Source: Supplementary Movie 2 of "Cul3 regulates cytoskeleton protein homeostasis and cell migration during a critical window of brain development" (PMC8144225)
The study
Cul3 encodes a ubiquitin ligase, which marks proteins for degradation. The authors study mice with one working copy of Cul3 (Cul3+/-), looking at behaviour, brain development and cells in culture.

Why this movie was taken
It is an in vitro migration assay. Neural progenitor cells (NPCs) from the cortex of E13.5 Cul3+/- mouse embryos were gathered overnight into a neurosphere (about 2,000 cells seeded per well), embedded in a 3D gel and filmed. Supplementary Movie 1 is the wild-type (Cul3+/+) counterpart. Single panel, bright-field, no fluorescent marker, so grey levels do not report any protein. The movie description says matrigel; the methods for the 72 h live imaging describe bovine collagen, 10x objective, one image every 10 min. No clock or scale bar is visible in the supplied frames; 390 frames at 10 min would be about 65 h, so exact timing is uncertain. The paper does not identify the other objects in the field.

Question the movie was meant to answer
How do the sphere and the cells at its edge behave in the surrounding gel over time?

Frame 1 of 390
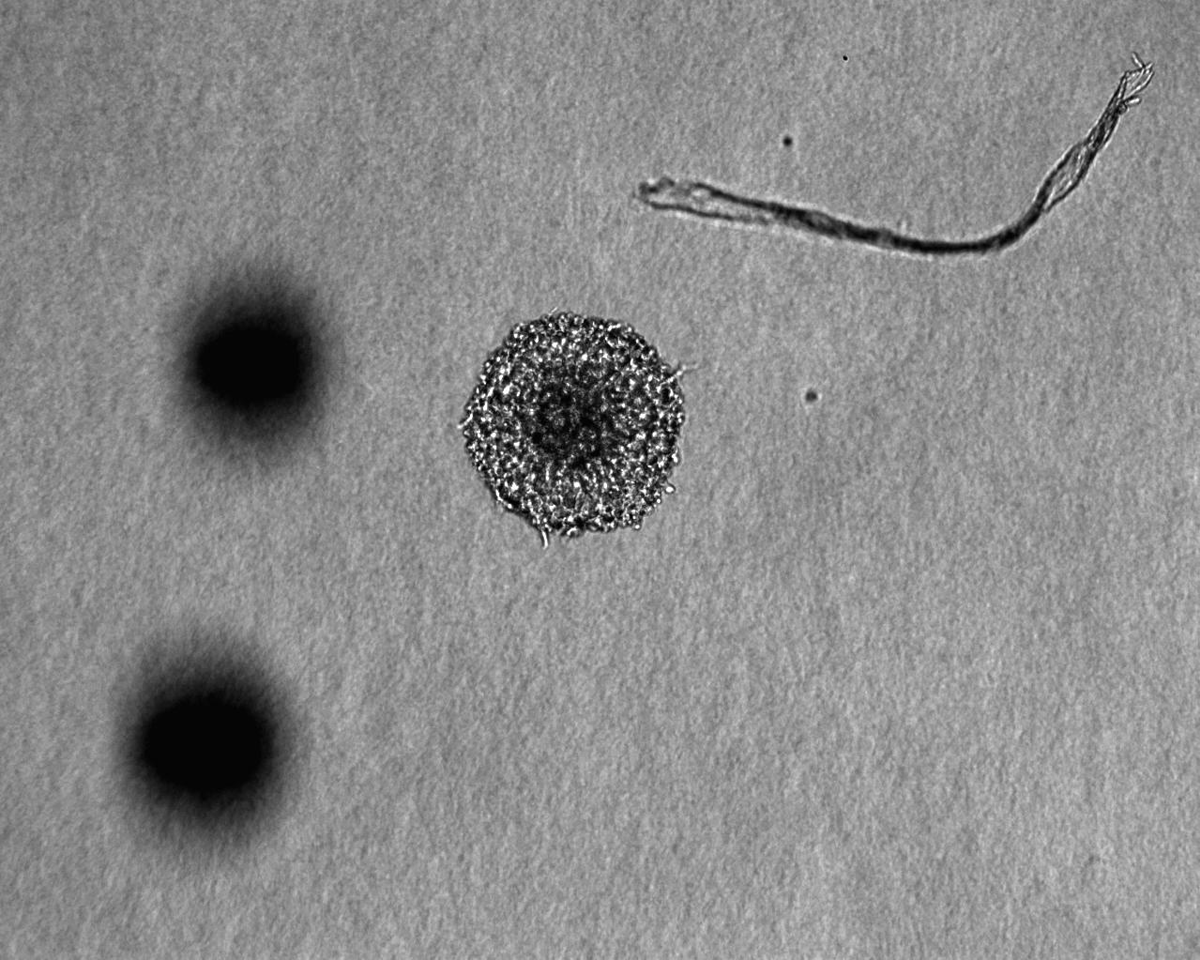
The neurosphere is a ball of cortical progenitors, probably mixed with some newborn neurons, held together by cell-cell adhesion. In the E13.5 cortex, progenitors divide near the ventricle and their neuronal daughters migrate outward, largely along radial glial fibres. Here that scaffold is replaced by a gel. To leave, a cell must extend an actin- and microtubule-based process, grip the matrix, loosen its hold on its neighbours and pull its nucleus forward. Cul3 could affect several of these steps: Cul3 ligases help degrade RhoA, a regulator of actomyosin contraction, and RhoA is raised in the embryonic cortex of other Cul3+/- mice [PMC8443683]. The assay asks how well cells with one Cul3 copy invade the gel, which can only be judged against the wild-type movie.

At the start, cohesion dominates. The sphere is compact and nearly round, with individual cells packed as refractile grains right up to a sharp border, and no cell has clearly detached into the surrounding gel. A few border cells already carry short, thin projections, probably early protrusions probing the matrix, though single cells lying on the surface could look similar. The darker core most likely reflects greater thickness; it is not evidence of cell death. The two blurred dark bodies are opaque and show no cellular grain, so they are more likely air bubbles at another depth than other spheres, and the long strand is probably a fibre.

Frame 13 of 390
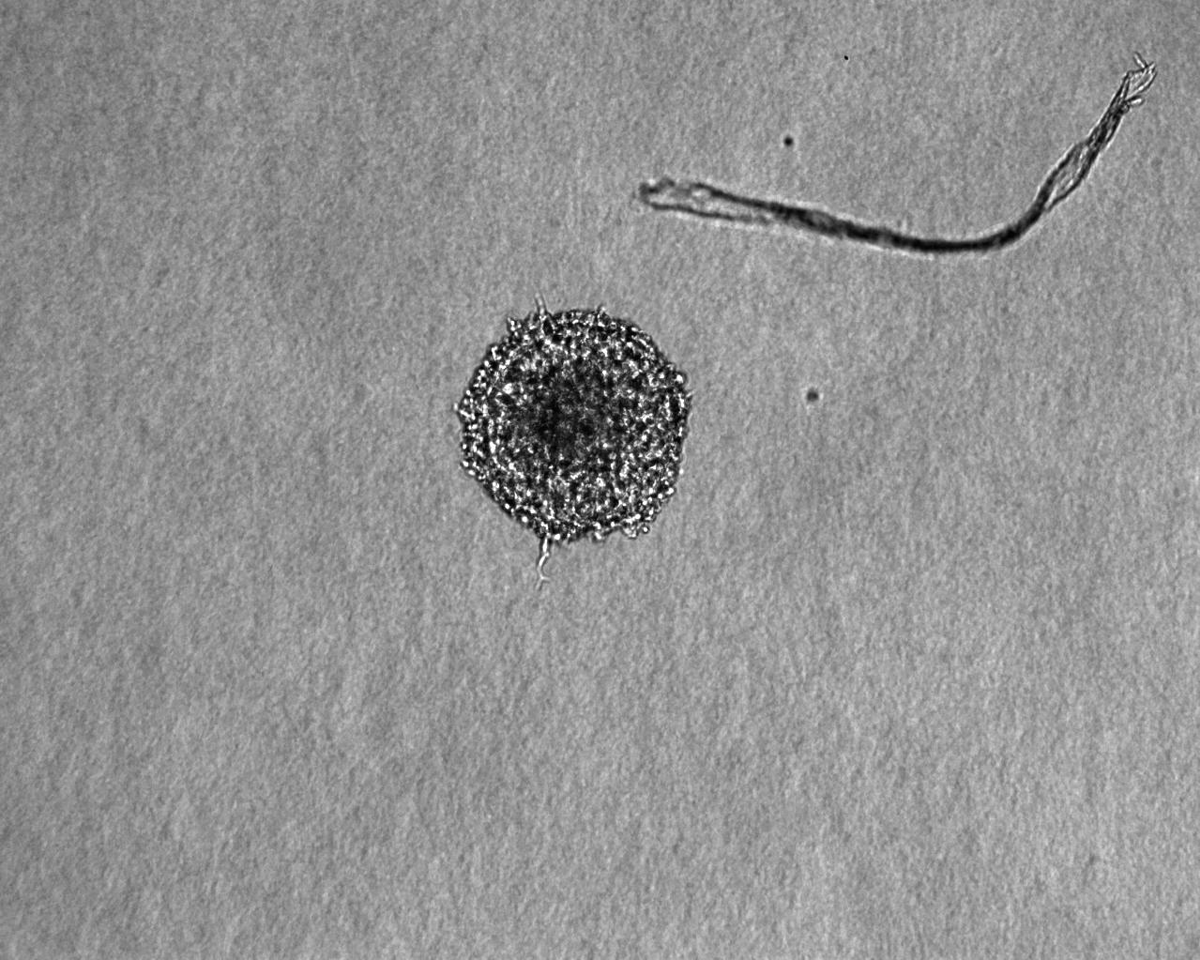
Border cells are now probing the gel more actively, but the sphere stays cohesive and no cell body has clearly left it. One process lengthens early, stalls, then extends again with a bent, possibly forked tip. That stop-and-go growth suits a leading process or neurite whose actin-rich tip samples the matrix while microtubules stabilise the shaft behind it; shape alone cannot say whether a progenitor or a newborn neuron made it. Another projection on the opposite side is gone, while short new ones appear elsewhere on the rim, so most early contacts are probably exploratory and are withdrawn unless they gain grip.

The sphere also widens gradually, by about 4%. Over roughly two hours, loosening, flattening or slight swelling seems likelier than cell division alone.

The two dark bodies shrink in place and vanish within this time, as air bubbles dissolving into the gel would.

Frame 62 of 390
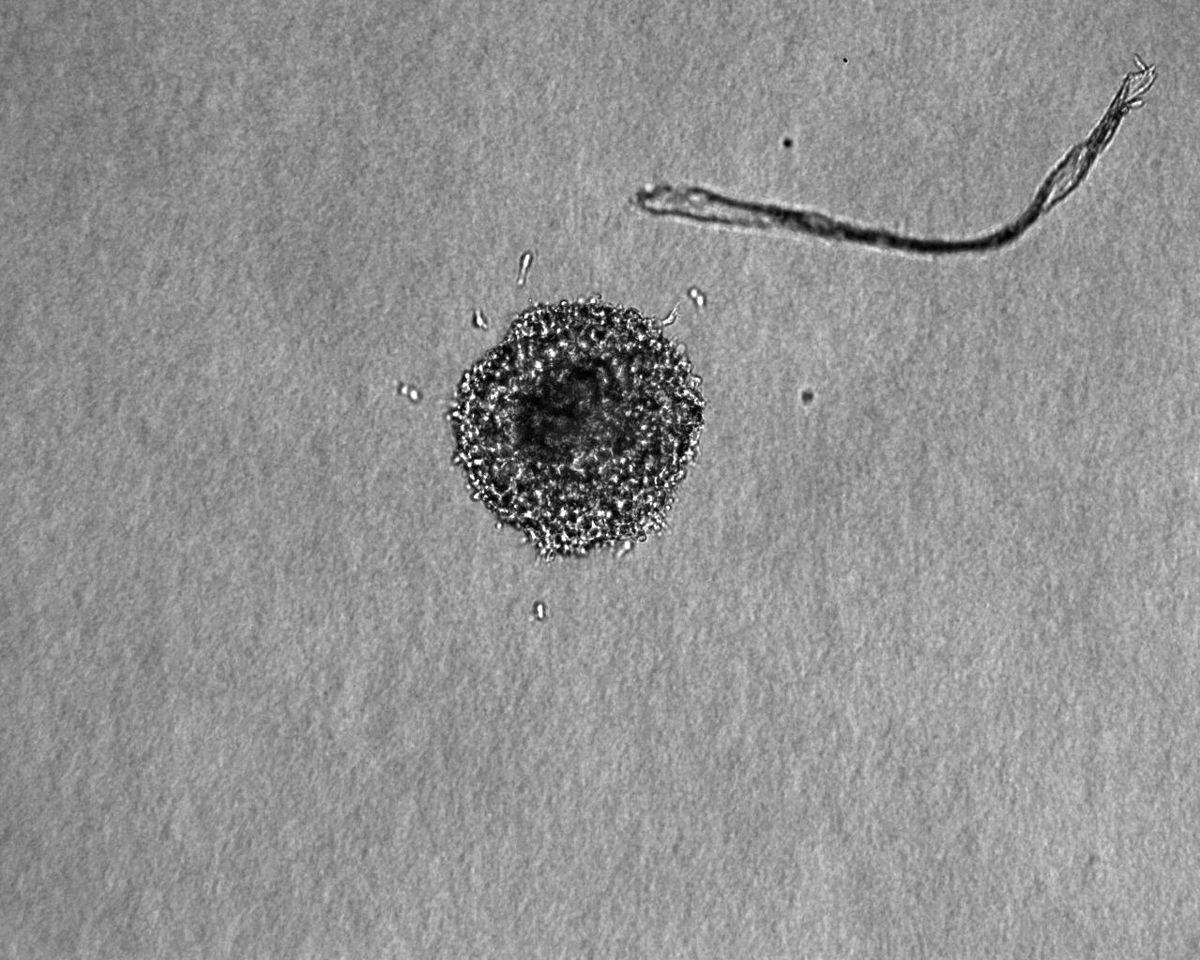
Single cells now leave the sphere, so adhesion at the border is giving way locally while the core stays cohesive. Over roughly 8 h, about five cells reach the gel at scattered sites around the rim, suggesting individual radial escape rather than sheet spreading or one guiding cue. The long process seen earlier gave way to a rounded body just off the rim, so it was probably a motile cell's leading process rather than a stable neurite.

Escape is saltatory. Cells emerge elongated, often with a process pointing outward, then shorten and stall within about a quarter of a sphere diameter; the top cell later lengthens again. Such cycles suggest protrusion and grip alternating with actomyosin-driven retraction.

Two escaped cells, single at first, came to look like close doublets almost in place. On the left, the second body forms where that cell's outward process had carried a bead, so a swelling in one cell's leading process is the likelier reading; migrating cortical neurons form such swellings [PMC5532600]. At the upper right, one compact body becomes two similar ones within about 10 min, which fits division, though a constricted cell body could look similar.

The sphere widens by a further 8%, now perhaps partly through proliferation.

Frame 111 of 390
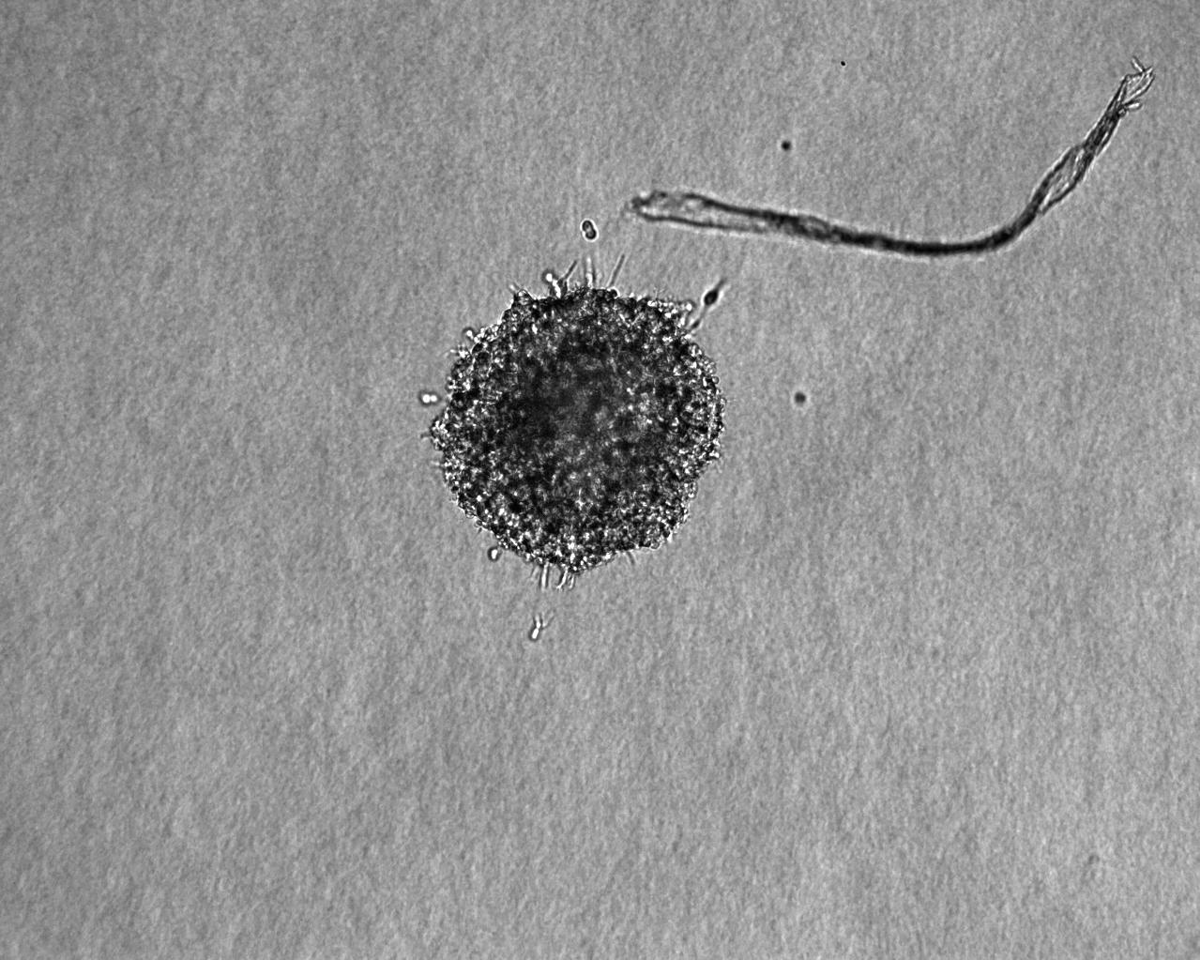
More border cells are now polarising outward, but escape into the gel stays limited. Thin radial processes multiply in roughly the second half of this 8 h interval, forming clusters at the top and bottom of the sphere. They could be leading processes or neurites. One cell beside the upper right rim takes a spindle shape with a process at each end, the posture of a motile progenitor or newborn neuron.

Net progress is slow because cells turn over near the border. Some early escapees are overtaken by the rim or rejoin it, others emerge, and about five remain free, none far out. The cell below the sphere, long parked, sends a process outward, follows it by about a tenth of a sphere diameter in 1-1.5 h, then parks again. A cell above the sphere extends a process, moves outward and rounds up; its two-lobed look in the last frame is too brief to call a division. The upper-right doublet becomes a single, sometimes elongated, body, and the left one merges and reappears with its smaller lobe on the other side. Both therefore look more like single cells changing shape than daughter pairs.

The sphere widens by a further 10-15% while its core grows paler and more diffuse, suggesting loosening or flattening alongside any proliferation, although a focus shift could contribute.

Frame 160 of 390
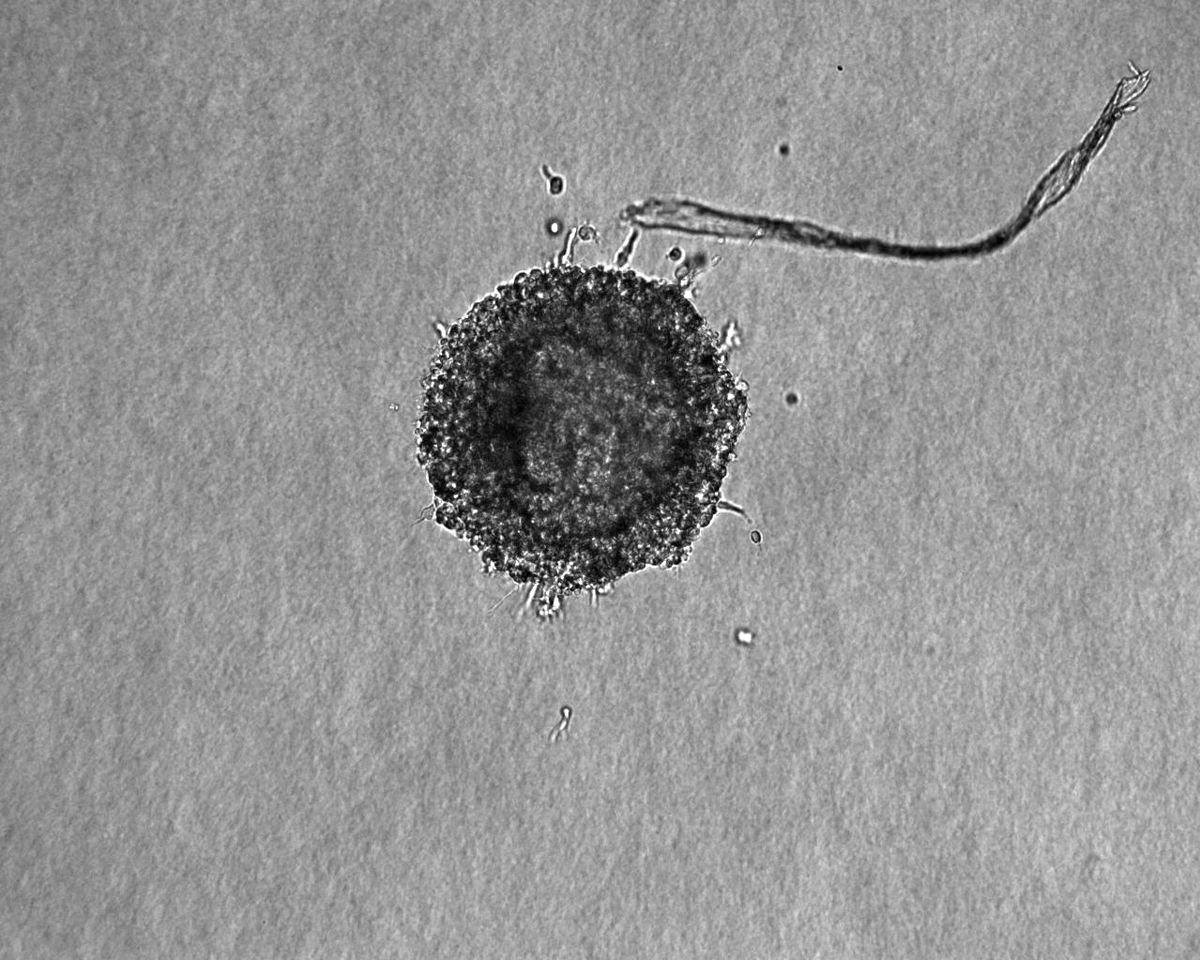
Escape now outpaces recapture: about eight cells lie free, against five before, yet the sphere remains the main body. The longest run is made by a thin cell that comes off the lower rim midway through the interval. It trails or leads with a slender process and covers about a third of a sphere diameter in under 4 h, ending farthest out. Another escapee starts as a process on the lower right rim, is free and elongated within about 1.5 h, slows, then stays put for roughly 3 h as a compact body. Such a burst and stall suggests traction is briefly gained, then lost.

Border cells also use each other's paths. At the bottom they reach the stranded earlier cell and form a short column, perhaps brief chain migration, before the column shortens. Above, the rounded cell sends out processes again while border cells climb a radial column to meet it, and branched, elongated cells then come off that column. The extra cells there are therefore mostly newcomers from the rim, not its daughters. The left doublet is reabsorbed by the rim.

The sphere widens about 15%. Its paler centre suggests thinning, but progenitors cycling in roughly half a day or more could also contribute substantially.

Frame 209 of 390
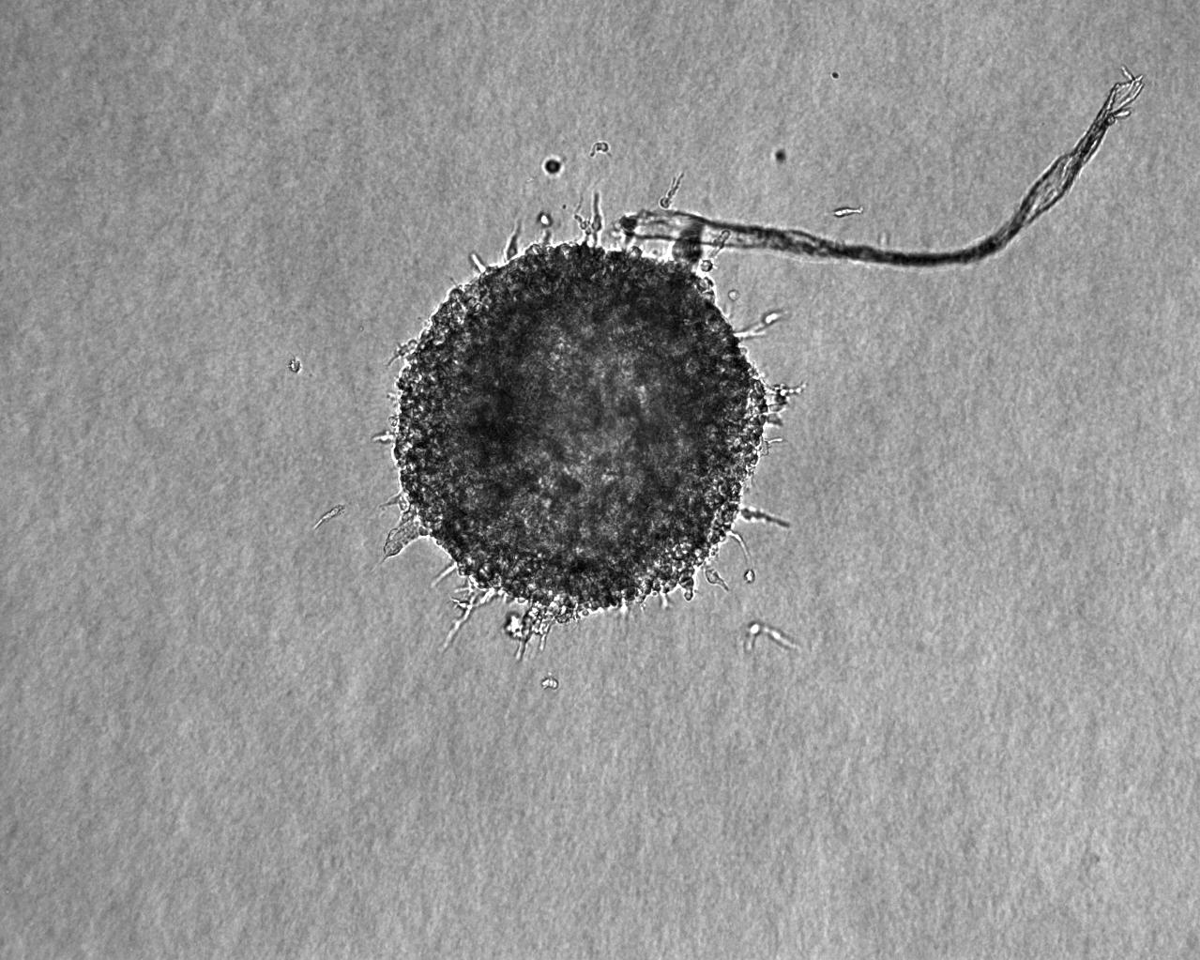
Outward polarisation now spreads around nearly the whole rim, including the previously quiet left side, which argues against a single attractive source. Thin processes appear there midway through the interval, and two cells are later free; over roughly the last 2 h they move well clear of the border. Gripping the matrix and breaking neighbour adhesions therefore seems to be the slow step, with movement in bursts once free.

Direction is not fixed. The lone cell below, previously the farthest out, moves back toward the sphere, fastest in the first 5 h. About a quarter of that return is the gel itself, whose texture is creeping inward on every side; the rest is the cell's own movement. A right-hand process reaches a small dark particle embedded in the gel since the start and holds beside it for about 5 h, perhaps anchored, until the rim catches up. The lower-right escapee rounds up, then becomes V-shaped: division or a branched leading process.

About ten cells are free. The farthest lies beyond the strand, roughly parallel to it, and a thick column bridges rim and strand, so the strand may guide cells. The sphere widens about 15% more and remains dominant.

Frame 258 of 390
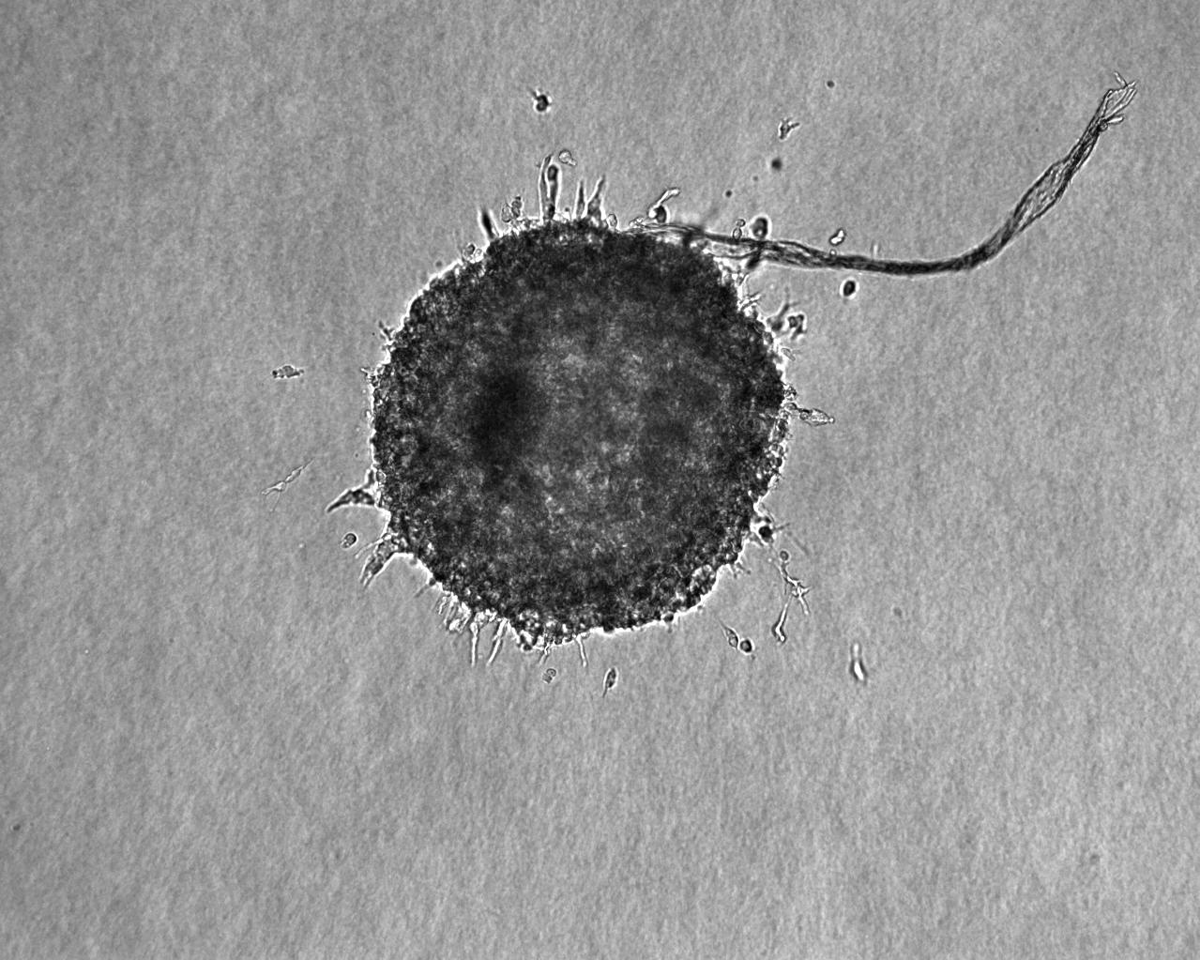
Escape is accelerating: roughly fourteen cells or close pairs lie free, against about nine, with most new exits coming in the last 4 h from the upper and lower right rim. More border cells have probably completed the slow step of gripping matrix and releasing neighbours. At lower right, branched, elongated cells form a loose string outward, perhaps a chain following a shared path.

Movement remains bursty and reversible. The dark round cell above the sphere, long stationary, extends a process, travels outward for about 2.5 h, then parks for 4 h with short processes. The far-left cell moves out, then turns back while elongating.

The lower-right V resolves into two separate bodies within about 1.5 h and one drifts outward, favouring division over a branched process.

The strand now looks less like a guide: its neighbouring cell barely advances, and a newly freed cell moves away beyond it. The sphere widens another 12%, overtaking the bridging column, so expansion still keeps pace with most escapees.

